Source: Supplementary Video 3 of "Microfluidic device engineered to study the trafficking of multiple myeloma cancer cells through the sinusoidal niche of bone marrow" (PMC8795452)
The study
The authors build a two-chamber culture device. A flow channel lined with human endothelial cells (EA.hy926) lies against a collagen gel holding human stromal cells (HS-5) and human multiple myeloma cells (MM.1S). Between them is a transparent polyester membrane with pores of about 10 µm, with endothelial cells grown on its channel side.

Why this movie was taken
After 26 h of culture, the chemokine CXCL12 (640 ng/mL) was added to the medium in the flow channel, and cells were imaged over the following 4 h. This is an enlarged view of one area, Area (i), of Video 2, chosen to follow one MM.1S cell. In Video 2, endothelial cells were labelled green (CMFDA), stromal cells red (CMTPX), and MM.1S cells were unstained; the frames here look greyscale. Red arrows in Video 2 mark MM.1S cells; the red arrow here probably does the same. There are 25 frames in a single panel; the frame interval, exact times and scale are not given.

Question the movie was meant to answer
What, if anything, does the MM.1S cell do over time with CXCL12 in the flow channel?

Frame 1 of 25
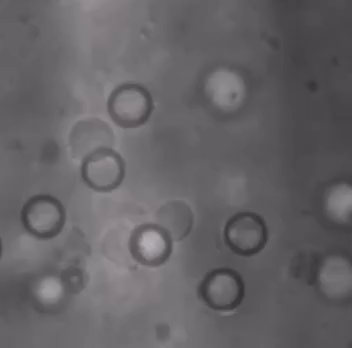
The system is a simplified bone-marrow sinusoid: human endothelial cells line a flow channel, and a porous membrane separates them from a collagen gel where stromal cells and MM.1S myeloma cells live. In marrow, stromal cells secrete CXCL12, which binds CXCR4 on myeloma cells and drives homing [PMC7104491]. In other myeloma lines this migration needs Gi, and CXCL12 activates RhoA [PMC3164673]; integrins then help hold the cells in the niche. Adding CXCL12 to the channel should put a competing source on the vessel side. The experiment asks whether a myeloma cell moves toward it, which would mean squeezing through a pore and past the endothelium.

At this starting point no cell can be seen crossing. The sharp, similar-sized rings match the labelled pores in the companion clips, about 10 µm each. The blurred bright bodies are rounded cells at another depth: the companion wide view, focused differently, shows sharply outlined round cells in the same arrangement. The pale discs beside two pores resemble the MM.1S cells marked in companion clips, so they are probably unstained myeloma cells near the membrane. The field straddles the edge between regions labelled Channel and PSA, probably the adhesive bounding the channel. No arrow marks the cell to follow yet, and one frame cannot show motility.

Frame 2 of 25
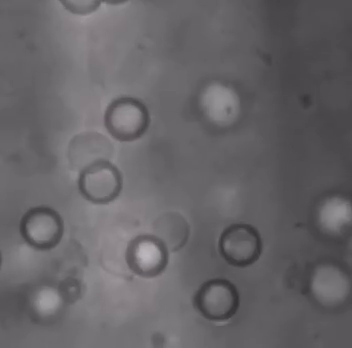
The myeloma cells have not yet shown directed movement toward the CXCL12 side. Pores, blurred round cells and the small dark body near the lower-left pore all shift together by about 3 µm, while pore widths and spacings shrink by the same 2%, so the view has changed rather than the cells. The two pale discs keep their places beside their pores. They lose some interior shading together, which points to a focus change. The dark body stays beside its bright neighbour and keeps its rounded shape, with no protrusion or entry into a pore.

The wide view's clock advances 10 min per frame, and this clip has the same number of frames, so about 10 min has probably passed. CXCR4 signalling can activate RhoA within 2 min in other myeloma lines [PMC3164673], but the chemokine must first diffuse through the membrane, so this lack of visible polarisation says little yet.

Beside the bright-centred pore, opposite its pale disc, a faint curved outline becomes clearer along its lower edge. This could be the margin of another cell, but the same focus change could bring it out.

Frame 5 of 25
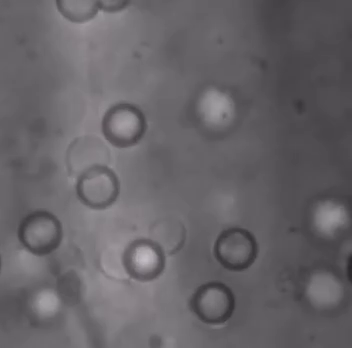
A spread cell probably takes shape beside the lower-left pore, the only place that changes strongly over this interval. The small dark body first loses its compact, bright-centred form and turns irregular and grainy. Then, within a single frame step, it becomes a larger, smoother dark patch, and a dark band extends away from it. It stays beside its bright neighbour throughout, so this is reshaping or a change in depth rather than net migration.

The patch is not a strong myeloma candidate. MM.1S cells marked in companion clips are round, pale discs, whereas a labelled HS-5 stromal cell is a smooth, dim, pointed patch more like this one. The wide view also shows CMFDA, the endothelial label, around this corner, so a spreading stromal or endothelial cell is at least as likely. Nearby pores keep their contrast, so the abrupt change is local, although this body alone may have moved in depth.

The pale discs, the better myeloma candidates, hold their positions beside their pores to within about 0.3 µm, and no cell visibly enters a pore.

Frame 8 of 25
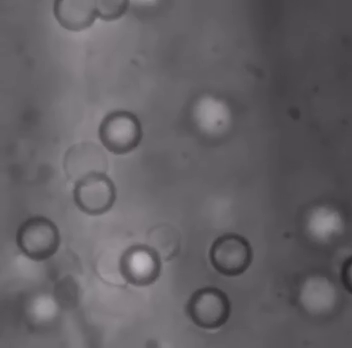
The cells near the membrane make no net progress toward CXCL12 over this interval, probably about half an hour. Both pale discs stay within about half a micrometre of their places beside their pores. They neither round off the pore rim nor enter it, so if they are myeloma cells they are tethered or simply resting. CXCR4 signalling can strengthen integrin adhesion as well as drive movement, but nothing here shows that it is acting. Pores shrink and draw together in equal proportion, so the whole-field shift is a change in view and not tissue contraction.

The dark patch near the lower-left pore keeps its distance and angle to its bright neighbour, and the dark band leading from it keeps essentially the same contrast. The earlier change was therefore not a momentary flicker. A stable body with a stable process fits a stromal or endothelial cell that has spread and stayed attached, and offers no sign of withdrawal. No cell enters a pore.

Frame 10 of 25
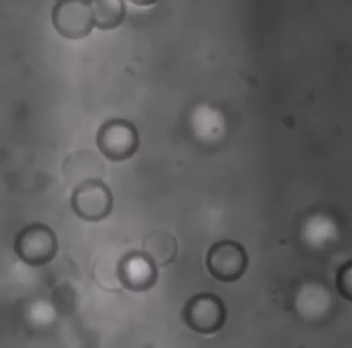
The cells near the membrane remain still: neither pale disc leaves its pore, and the dark patch with its band keeps its place beside its bright neighbour. The whole field only drifts with the view, which brings a cluster of pores in at its edge. If the discs are MM.1S, holding still could reflect integrin attachment, a shallow CXCL12 gradient at this depth, or simply too short a time.

A small cluster of dark grains beside the lower-right round cell also stays as it was. It has been there since the start, somewhat darker then, so it does not show a new arrival. It could be granular material, debris or part of a cell at another depth.

The pale disc above the bright-centred pore reads as a thin, complete circle about as wide as a pore, now with a few internal marks. A pore opening at another depth could look like this in one frame. Its pale interior with no thick dark rim fits a rounded cell better, but its stillness cannot distinguish the two.

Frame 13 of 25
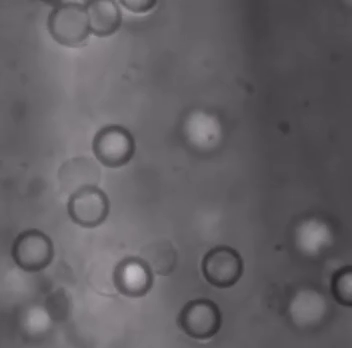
The pale disc beside the bright-centred pore starts to move, the first clear cell-like activity at the membrane. After holding still since the start, it shifts about 1.5 µm farther from that pore in one frame step, probably 10 min. In the next it swings round the pore's side by about 2 µm. It also changes from a thin-edged circle to a shaded, less regular disc. A fixed pore opening cannot shift alone, and the other disc, beside the pore above, stays within a few tenths of a micrometre relative to the pores.

The disc therefore looks like a rounded, weakly attached cell, probably an unstained myeloma cell, rocking or changing depth. Actomyosin contraction could drive this; thermal jostling or fluid could also rock a loose cell. A brief dimming and softening of the whole field in the middle of the interval probably exaggerates the change in shading, but it cannot produce a displacement of one body relative to its pore.

The dark patch near the lower-left pore keeps its place. No cell visibly crosses, and no movement toward CXCL12 can be established.

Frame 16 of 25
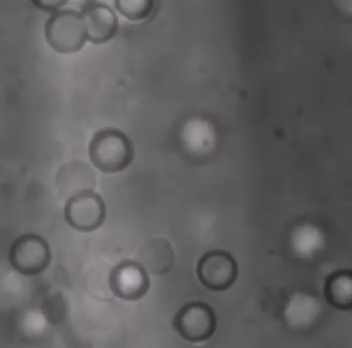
The pale disc beside the bright-centred pore keeps behaving like a soft, loosely held cell. From a partly outlined disc it becomes a complete, nearly round one with a crisp margin, then turns slightly taller than wide. Its centre moves by about 0.5 to 2 µm between frames, at most a fifth of a pore diameter, and ends slightly farther above that pore. The similar disc by the neighbouring pore moves less than 1 µm relative to the membrane, so drift alone cannot explain this.

Such wobbling probably reflects contraction and shifting cortical tension in a weakly attached cell, though refocusing could exaggerate the sharper edge, and jostling by fluid is possible. CXCR4 can drive contractility, but an unstimulated cell can also do this, and no steady direction or pore entry is visible.

A second site begins to change. The pore above the neighbouring disc, evenly bright until now, dims inside and its rim thickens, while nearby pores keep their contrast. Something, probably a cell, may be moving into or over that opening. The dark patch near the lower-left pore does not change.

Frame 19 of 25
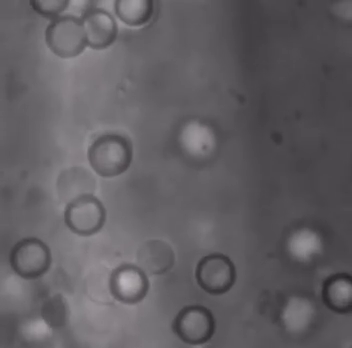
The pore next to the steadier pale disc now shows a cell active at its opening. A thin, hazy margin appears along one side of its rim, then shifts round to the top and opposite shoulder, while the pore's interior, already dimmer, becomes divided into a brighter and a duller part. The ring itself barely moves relative to its neighbours, and nearby pores stay uniform, so a general focus change explains this poorly. The companion wide view, focused at another depth, shows a dark, blurred body at this same place during this period, which supports a real object. MM.1S cells marked in companion clips look much like this when part of the cell lies inside a pore and part bulges past the rim. A myeloma cell extending a soft lobe by actin assembly or blebbing is therefore probable. An endothelial cell edge remains possible, and neither crossing nor its direction can be seen.

The pale disc beside the bright-centred pore dips toward that pore, moves back out by nearly 3 µm and stands tall, then rounds up, with only a small net displacement. That supports wobbling of a loosely held cell rather than steady migration. Nothing here ties either activity to CXCL12.

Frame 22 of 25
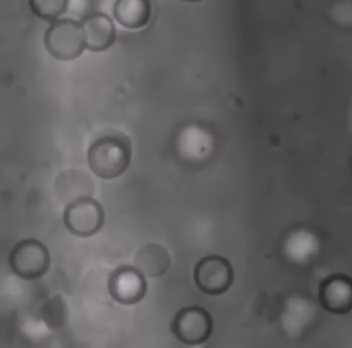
The cell at the pore beside the steadier pale disc stays active. Its soft lobe grows from a thin margin into a broader shaded cap over the top and one shoulder of the rim, swings partly down the side, then returns to the top. Meanwhile the bright part inside the pore dims, then returns as a compact spot next to the lobe. Changes inside and outside the rim at one place suggest a single cell body spanning the opening, probably redistributing cytoplasm as actin assembly and cortical contraction push the lobe out. Neighbouring pores keep their contrast, so general refocusing is unlikely. In companion clips, marked MM.1S cells make similar caps beside pores, so this is probably a myeloma cell probing or partly squeezing through, but no completed passage is visible and the lobe's side of the membrane is unclear.

The pale disc by the bright-centred pore dips toward that pore without net travel. Two of the rounded cells at other depths become elongated or notched, so cells away from the pores are also changing shape. In the current frame a bright sliver appears at the PSA-side border, like the halo at a rounded cell's edge: another cell is probably arriving. Without an untreated comparison, CXCL12's part in any of this stays open.

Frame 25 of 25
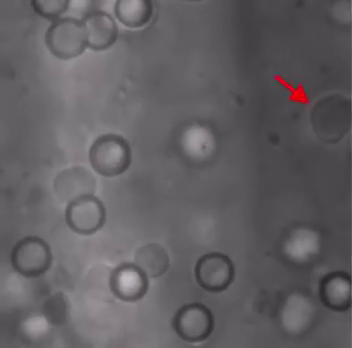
A rounded cell moves into view near the membrane, and the arrow, which marks migrating MM.1S cells in the wide view, points to it. From a faint edge at the border its front advances in uneven steps, fast, slow, fast, by at least 12 µm relative to the pores, until most of its body is visible. At a probable 10 min per frame, that is roughly 25 µm per hour. Drift cannot explain this, because nearby landmarks barely shift. In the wide view the same body hardly moves after it appears and then advances in the last frame, so the first large step may partly reflect a change in depth.

The cell is about 14 µm tall, some 1.4 times a pore's width, and shows no clear leading protrusion. It may be crawling with weak adhesion, moved by actin assembly and cortical contraction; passive displacement by fluid is also possible. Its path leads sideways from the PSA region toward the channel edge, the direction expected if CXCL12 reached it from the channel, but one short track cannot show attraction.

The cap at the other pore has gone, withdrawn or out of focus, although that pore's interior stays unevenly bright, so part of the cell may remain inside. The arrow does not rule out the cap or the pale discs as further myeloma cells. No pore crossing by the marked cell is visible, and its side of the membrane is unclear.

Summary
The device models a marrow sinusoid: endothelium on a porous membrane, with stromal and myeloma cells in collagen behind it. From other work, CXCL12 acting through CXCR4 drives myeloma migration and homing [PMC7104491, PMC3164673], so CXCL12 in the channel could draw myeloma cells toward it. The companion wide view runs at 10 min per frame, so this clip probably spans 4 h.

The view drifts and shrinks by 9%, with pore width and spacing falling alike, so this is not tissue contraction. Blurred bright bodies are rounded cells at another depth. A small dark body near the lower-left pore becomes a smooth patch with a band at frame 5 and then stays; it is probably a spread stromal or endothelial cell. The pale disc beside the bright-centred pore holds still until frame 11, then rocks by 1 to 3 µm between many frames without net travel. The upper pore dims from about frame 14, and a hazy cap sits on its rim in frames 17–22, then disappears. From frame 22 a rounded, arrowed cell, MM.1S by the authors' marking, enters from the PSA side and advances at least 12 µm by frame 25.

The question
The movie answers this partly. After CXCL12 is added, the marked cell appears only in the last half hour or so. Between frames 22 and 25 it moves sideways, in uneven steps, from the PSA region toward the channel edge, and remains rounded. Its displacement relative to the pores shows that the cell itself moved, by crawling or by being carried in fluid, although the first step may include a change in depth. It is not seen entering a pore, and its side of the membrane cannot be determined. Its heading fits attraction to the channel, but the track is short, and without an untreated comparison the clip cannot show that CXCL12 caused it.

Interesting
First, the marked cell is about 14 µm tall, some 1.4 times a pore's width, so crossing would require it to squeeze. It may travel by weakly adhesive, contraction-driven movement while rounded. I am fairly sure of its size and outline, but not of the mechanism. Three-dimensional imaging with an actin reporter, flow stopped, and blockers of myosin or integrins would test this.

Second, the two pale discs resemble MM.1S cells that companion clips mark beside pores. One rocks by up to a quarter of a pore diameter while the other stays nearly in place, so both may be myeloma cells held differently at the membrane. My confidence is moderate for the mobile one and lower for the steadier one. Membrane-labelled MM.1S and focus stacks would test it.

Third, the transient cap is probably a myeloma cell partly inside an opening. Marked cells in companion clips form similar caps, and the wide view shows a dark body at this pore in another focal plane. My confidence is moderate; an endothelial edge could mimic it. It may have withdrawn, moved out of focus or gone deeper, as the pore's interior stays uneven. Labelling both cell types, with and without a CXCR4 blocker, would show whose lobe it is and whether CXCL12 drives it.

